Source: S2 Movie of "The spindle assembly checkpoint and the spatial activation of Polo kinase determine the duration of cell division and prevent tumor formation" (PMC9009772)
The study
The authors film asymmetrically dividing neural stem cells (NSCs, neuroblasts) in dissected third-instar Drosophila larval brains, and test how the mitotic kinases Aurora A, Aurora B and Polo act in cell division, using mutants and GFP-tagged Polo variants.

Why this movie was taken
It compares three genotypes side by side. Left: control (wild type). Middle: aurA mutant (Aurora A kinase). Right: aurA mutant expressing PoloT182D::GFP, a phosphomimic Polo designed to be constitutively active. Magenta is mCherry::Tubulin (microtubules), driven by Insc-Gal4; green, right panel only, is the GFP-tagged Polo variant. Spinning-disk imaging at 25°C; Z-series of 20 µm with 1 µm steps were acquired, but how the displayed image was made is not stated. The clock is min:s, with 00:00 at nuclear envelope breakdown (NEBD); it runs from -09:00 to 58:30 over 46 frames, so about 90 s apart. Sequences differ in length; a panel is black when it has no more frames. Scale bar 5 µm.

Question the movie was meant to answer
How does mitosis proceed, in appearance and timing, in each of the three genotypes?

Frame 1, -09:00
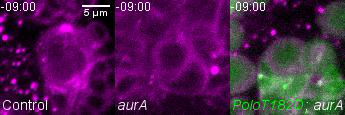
These are neuroblasts, large stem cells of the fly larval brain that divide asymmetrically into a new neuroblast and a smaller ganglion mother cell. To divide, a neuroblast must mature its two centrosomes, break down its nuclear envelope, build a bipolar spindle and satisfy the spindle checkpoint before anaphase and cytokinesis. Aurora A promotes centrosome maturation and spindle assembly. In human cells it activates the Polo homologue Plk1 at the residue matching T182, whereas at fly kinetochores that phosphorylation depends on Aurora B (PMC3265468). The comparison therefore asks what mitosis loses without Aurora A, and whether a Polo that mimics this phosphorylation can restore any of it.

Nine minutes before NEBD, all three neuroblasts still have intact nuclei, seen as zones that exclude tubulin. The control already has a strong microtubule-organizing centre at its cortex, probably the apical centrosome, which wild-type neuroblasts keep active through interphase. The *aurA* cell shows no comparable focus beside its nucleus, which fits weak centrosomes, although one could lie outside the displayed plane. In the third neuroblast, PoloT182D::GFP is already in the nucleus, only modestly above the tubulin-rich cytoplasm. Early nuclear entry is known for this phosphomimic in cultured fly cells (PMC5700101). Neighbouring cells carry brighter GFP, with foci that may be centrosomes or kinetochores.

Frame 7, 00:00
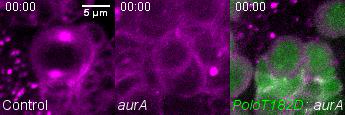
The control neuroblast finishes its prophase preparation: both centrosomes are now strong microtubule organizers on opposite sides of the nucleus. The apical aster rounds up from the cortex into a compact focus, while the second becomes obvious only in the last 90 s or so. Wild-type basal centrosomes are known to mature this late, in prophase (PMC7433902), though this one may also have moved into view. Tubulin is still excluded between them, so the envelope is only starting to open.

The *aurA* cell reaches the NEBD mark without a comparable pair of asters, and its nucleus excludes tubulin about as well as nine minutes earlier. The PoloT182D cell also lacks prominent asters, and its Polo brightens in the nucleus without a strong centrosomal focus. Missing Aurora A need not be the only reason. In the companion movie of *polo* mutants, wild-type Polo::GFP forms two brilliant centrosomal foci before NEBD, but PoloT182D stays nuclear and strong asters are missing although *aurA* is not mutated.

Beside this cell, a neighbour appears to finish dividing: a tubulin bundle narrows, a Polo focus forms there, probably at the midbody, then fades as Polo fills a distinct, probably re-formed nucleus.

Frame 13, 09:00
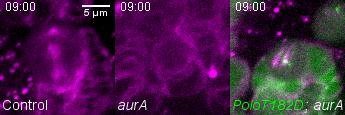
Control microtubules take under eight minutes to go from two asters to probable anaphase. Tubulin floods the nuclear space within 90 s, a bipolar spindle joins the centrosomes by 03:00, and it thickens into a spindle about 8.4 µm long by 06:00. At 07:30 its dense halves have moved about 1.6 µm farther apart and its middle has thinned, as expected if kinetochore fibres shorten and poles separate; published wild-type neuroblasts leave mitosis at 6–7 min (PMC4660220). By 09:00 the apical aster is detached from two masses between the poles, probably the forming central spindle. Chromosomes are unlabelled, so anaphase is an inference.

The *aurA* cell has no spindle at 09:00. Tubulin inside its nucleus rises only slowly and the outline persists, suggesting slow nuclear opening and weak microtubule nucleation.

The PoloT182D cell opens its nucleus sooner: tubulin evens out by 04:30, nuclear Polo drains from 03:00 to 06:00, then gathers into bright clusters at 07:30, probably kinetochores. Microtubule bundles appear beside these foci at 09:00, so a spindle begins around the chromosomes without prominent asters, well behind the control. A second PoloT182D cell, lying apart from this cluster, loses nuclear Polo at about 06:00 and is probably entering mitosis too.

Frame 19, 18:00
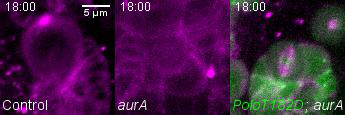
The control neuroblast completes an asymmetric division. Its central spindle shifts basally and narrows into a thin bundle by 13:30, as expected if the furrow compacts it while pinching off a small basal daughter. The retained apical centrosome flattens against the cortex, then condenses into a strong focus. From 15:00 a tubulin-free zone appears and widens, showing that the nucleus has re-formed and is growing.

The *aurA* cell still builds no recognisable spindle; its nuclear outline fades until tubulin is uniform by about 16:30, some 15 minutes after the control reached that state.

In the PoloT182D cell, the short bundles extend into a compact bipolar spindle by 12:00, about 5.5 µm long, with Polo clusters between the poles, probably at kinetochores. These begin to dim after 15:00, but the spindle neither elongates nor splits by 18:00. Assembly has therefore advanced beyond that of the *aurA* cell shown, without large polar asters, while anaphase remains delayed. An active spindle checkpoint could explain the wait, though no checkpoint marker is shown. The second PoloT182D cell gains a compact tubulin mass with Polo beside it by 12:00, probably a spindle seen nearly end-on, so it is also in mitosis.

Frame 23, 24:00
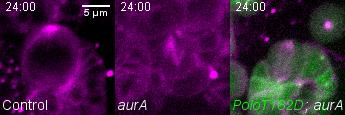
The *aurA* neuroblast finally builds a spindle, so losing Aurora A here delays assembly rather than abolishing it. A faint tubulin focus appears by 21:00 where the nucleus had been, then becomes a short, dense bundle by 22:30 and a longer, spindle-like array by 24:00. The control had a spindle by 03:00. The array lacks strong polar asters, so microtubules may arise largely through chromatin- or augmin-dependent nucleation, though some may have entered the displayed plane.

The PoloT182D cell holds its bipolar spindle, with brighter poles, until 22:30. Its central Polo clusters fade steadily and are barely distinct by then, before the spindle changes, so Polo probably leaves kinetochores gradually as they become attached rather than all at once at anaphase. By 24:00 the spindle has given way to diffuse tubulin and a concentration near the outer cortex. This is probably anaphase onset, about 16 minutes later than in the control; spindle tilt could contribute, so cleavage must confirm it.

The second PoloT182D cell keeps its dense tubulin mass, brightest at 22:30–24:00, and stays in mitosis. The control remains in interphase, with a large nucleus and an active apical centrosome that broadens along the cortex.

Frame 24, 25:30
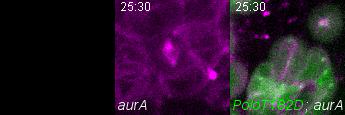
The PoloT182D neuroblast has probably entered anaphase. The diffuse tubulin of 24:00 has resolved into one long, thin bundle running from near the outer cortex deep into the cell, about 7.6 µm long against 5.5 µm for the earlier spindle. Anaphase B would produce this, as kinetochore fibres shorten, poles separate and interpolar microtubules bundle into a central spindle. Polo is mostly diffuse, but a short streak now lies on the middle of the bundle, where none stood out at 24:00. Polo is known to move from kinetochores to the central spindle at anaphase, so this supports the anaphase reading, although no furrow is clear yet and a spindle rotating into the displayed plane could also look longer.

The *aurA* cell is still consolidating its spindle, which has become denser, more compact and brighter at one end. That end may be a focusing pole, though still without a large aster. It shows no sign of anaphase.

The control sequence has ended with that cell in interphase, while both mutant cells remain in mitosis.

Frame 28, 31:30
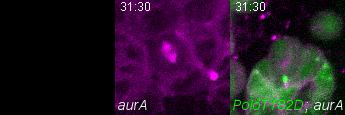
The PoloT182D neuroblast has left mitosis and is finishing division, which confirms the anaphase reading at 24:00. Its long interpolar bundle broadens and divides into two tubulin masses with a Polo band between them at 27:00, then compacts by 28:30 into two dense segments with a bright Polo focus in the gap. This is what a furrow would produce as it compacts the central spindle into a midbody, though the membrane is unlabelled. The focus lies deep in the cell, consistent with a small basal daughter and retained asymmetry. Polo also begins to refill a nucleus near the outer cortex at 28:30, which is distinct by 31:30 while midbody tubulin thins. The phosphomimic thus moves in turn through kinetochores, central spindle, midbody and nucleus, about 15 minutes behind the control.

The second PoloT182D cell follows: its tubulin mass collapses between 25:30 and 28:30 and Polo refills a nucleus by 30:00–31:30. It spends about as long in mitosis as the first, so this intermediate timing is not peculiar to one cell.

The *aurA* spindle stays compact and bipolar, about 4 µm long, with a less dense middle, perhaps where chromosomes lie. It neither elongates nor splits, so anaphase remains delayed.

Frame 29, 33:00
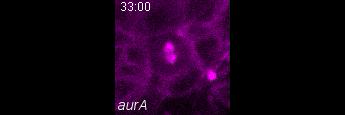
The *aurA* neuroblast is still in mitosis 33 minutes after NEBD, with a short bipolar spindle, under half the length of the control's 8.4 µm. Its tubulin forms two dense lobes with a thinner middle, most simply two half-spindles either side of the chromosomes, which are unlabelled. Early anaphase could also clear the middle as kinetochore fibres shorten, but the spindle has not lengthened and the gap is no clearer than at 28:30, so metaphase or prometaphase remains likelier. The spindle also turns slightly, as might be expected if few astral microtubules anchor it to the cortex.

This cell has now held a spindle for about 10 minutes, against roughly five in the control. Its delay therefore has two visible parts: slow assembly, then a long wait with a spindle. Poor kinetochore attachment on this small spindle could keep the checkpoint on. In other *aurA* neuroblasts, however, cyclin B is also destroyed late after the checkpoint is satisfied, and even without Mad2 (PMC4660220). This movie cannot separate the two.

The PoloT182D sequence has ended after division, leaving only the *aurA* cell still in mitosis.

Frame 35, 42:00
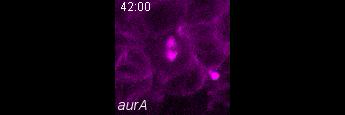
The *aurA* neuroblast is still held before anaphase 42 minutes after NEBD, with its spindle in a near steady state at 3.8–4.0 µm. Two dense tubulin lobes flank a thinner middle through most of the interval, and they never draw apart into separate polar masses or bundle into a central spindle. This makes the early anaphase considered at 33:00 unlikely, because the control passed from spindle to anaphase within minutes. Two half-spindles either side of unlabelled chromosomes fit better. The spindle has now lasted almost 20 minutes, so much of this wait cannot be blamed on slow assembly. Poorly attached kinetochores may still be keeping the checkpoint on, or cyclin B may be outlasting it; the movie reports neither.

The spindle keeps a slight tilt until 39:00, then swings by about 24° within 90 s without changing length appreciably, and keeps the new axis at 42:00. No large asters appear at its poles, so weak cortical anchoring remains a plausible reason for the turning.

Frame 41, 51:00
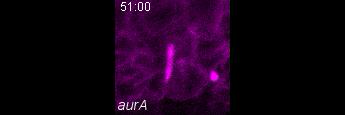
The *aurA* neuroblast finally enters anaphase, so its long arrest is reversible. Its two half-spindles persist to 45:00, when the gap between them deepens and the spindle lengthens from about 3.8 to 4.5 µm, perhaps the first sign of chromosome separation. By 46:30 they have given way to a fainter array over 6 µm long, as expected if kinetochore fibres shorten while the poles separate. APC/C has therefore probably switched on, roughly 39 minutes later than in the control and 22 minutes later than in the PoloT182D cell. The abrupt change after more than 20 minutes with a spindle fits cyclin B and securin finally being destroyed, whether the checkpoint or a slower degradation step held them. Slippage cannot be excluded, and segregation cannot be judged without labelled chromosomes.

The array narrows into one thin bundle by 48:00, then brightens with little further lengthening through 51:00. Interpolar microtubules are probably being crosslinked into a central spindle, so this step does not require normal Aurora A function. The bundle is not yet pinched into a midbody and no clear furrow is visible, so cytokinesis remains unconfirmed.

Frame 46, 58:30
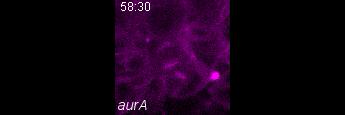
The *aurA* neuroblast is leaving mitosis and dismantling its central spindle, probably as cytokinesis proceeds. The interpolar bundle shortens slightly by 52:30, then dims, tilts and bends by 55:30. By 57:00 it has become two short, faint segments separated by a gap, which persist at 58:30. A furrow compacting the bundle into a midbody would produce this, much as in the PoloT182D cell at 28:30. Here, though, no furrow or Polo marker confirms cleavage, and some loss could be tilt out of the displayed plane. Tubulin-poor zones near the segments may be re-forming nuclei, but neighbouring cells make their ownership uncertain, so the daughters' relative sizes cannot be judged.

The exit from anaphase to a split bundle takes about 10 minutes, short beside the roughly 46 minutes before anaphase. The main delay without Aurora A therefore lies in spindle assembly and the wait for anaphase. No strong centrosome focus clearly returns in this cell, unlike the control. The persistent bright spot nearby predates this exit and is probably an older midbody remnant.

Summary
Neuroblasts divide by turning centrosomes into microtubule organizers, opening the nucleus, building a bipolar spindle and then triggering anaphase. Aurora A promotes the first steps; in human cells it also activates Plk1, while at fly kinetochores Aurora B phosphorylates Polo T182 (PMC3265468).

The control had two strong asters at NEBD, a spindle by 03:00 and probable anaphase by 07:30. By 13:30 its central spindle had narrowed basally; from 15:00 a nucleus re-formed beneath an active apical centrosome.

The *aurA* cell lacked strong asters, and tubulin evened out across its nucleus only by about 16:30. Its spindle appeared at 21:00–24:00, stayed near 4 µm long until 43:30, and gave way to probable anaphase by 46:30. Its central bundle split into two segments by 57:00, probably during cytokinesis.

In the PoloT182D cell, Polo left the nucleus at 03:00–06:00 and gathered in clusters, probably kinetochores, at 07:30. A spindle formed by 12:00, the clusters faded from 15:00, and probable anaphase came by 24:00. Polo then marked the mid-bundle at 25:30, a midbody-like gap at 28:30 and a nucleus by 31:30.

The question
The movie answers partly: timing and spindle appearance are clear for these three cells. From clock zero, probable anaphase was reached by 07:30 in the control, 46:30 in *aurA* and 24:00 with PoloT182D. Spindles before anaphase were about 8.4, 3.9 and 5.5 µm long. Without Aurora A, nuclear opening, assembly and the wait for anaphase all lengthened. With PoloT182D all three were shorter, but large asters did not return, suggesting partial rescue. A second PoloT182D cell, losing nuclear Polo at about 06:00 and its spindle at 25:30–28:30, shows similar timing; the control and *aurA* have one cell each. No *aurA* cell expressing wild-type Polo::GFP is shown, so the effect cannot be assigned to the phosphomimic mutation. Chromosomes and membrane are unlabelled, so anaphase and cleavage are inferred.

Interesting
1. Nuclear opening differs before any spindle forms: tubulin evens out by 01:30 in the control, 04:30 with PoloT182D and about 16:30 in *aurA*. Active Polo may speed envelope or lamina breakdown that lags without Aurora A, or weak nucleation may leave the outline undisturbed. The difference is fairly sure in these cells, the cause a guess. Filming a lamin marker and an inert nuclear reporter, with and without colcemid, would separate these.

2. The *aurA* spindle turns, most obviously by about 24° at 39:00–40:30, without large asters. Poor astral anchoring could let it drift from the polarity axis and misplace daughter fates. The turning is fairly sure, the cause a guess. Tracking spindle poles in 3D with Par-6 or aPKC, and testing *cnn* or *mud* mutants, would help.

3. PoloT182D marks probable kinetochores, central spindle and midbody, but no strong centrosomal focus before NEBD. In the companion movie it also misses centrosomes in a *polo* mutant not mutated for *aurA*, where wild-type Polo marks them brightly, and anaphase again comes at about 25 min. The missing asters may therefore reflect where this Polo goes as well as lost Aurora A. Confidence is moderate. Targeting PoloT182D to centrosomes in *aurA* cells, and imaging γ-tubulin, would test it.

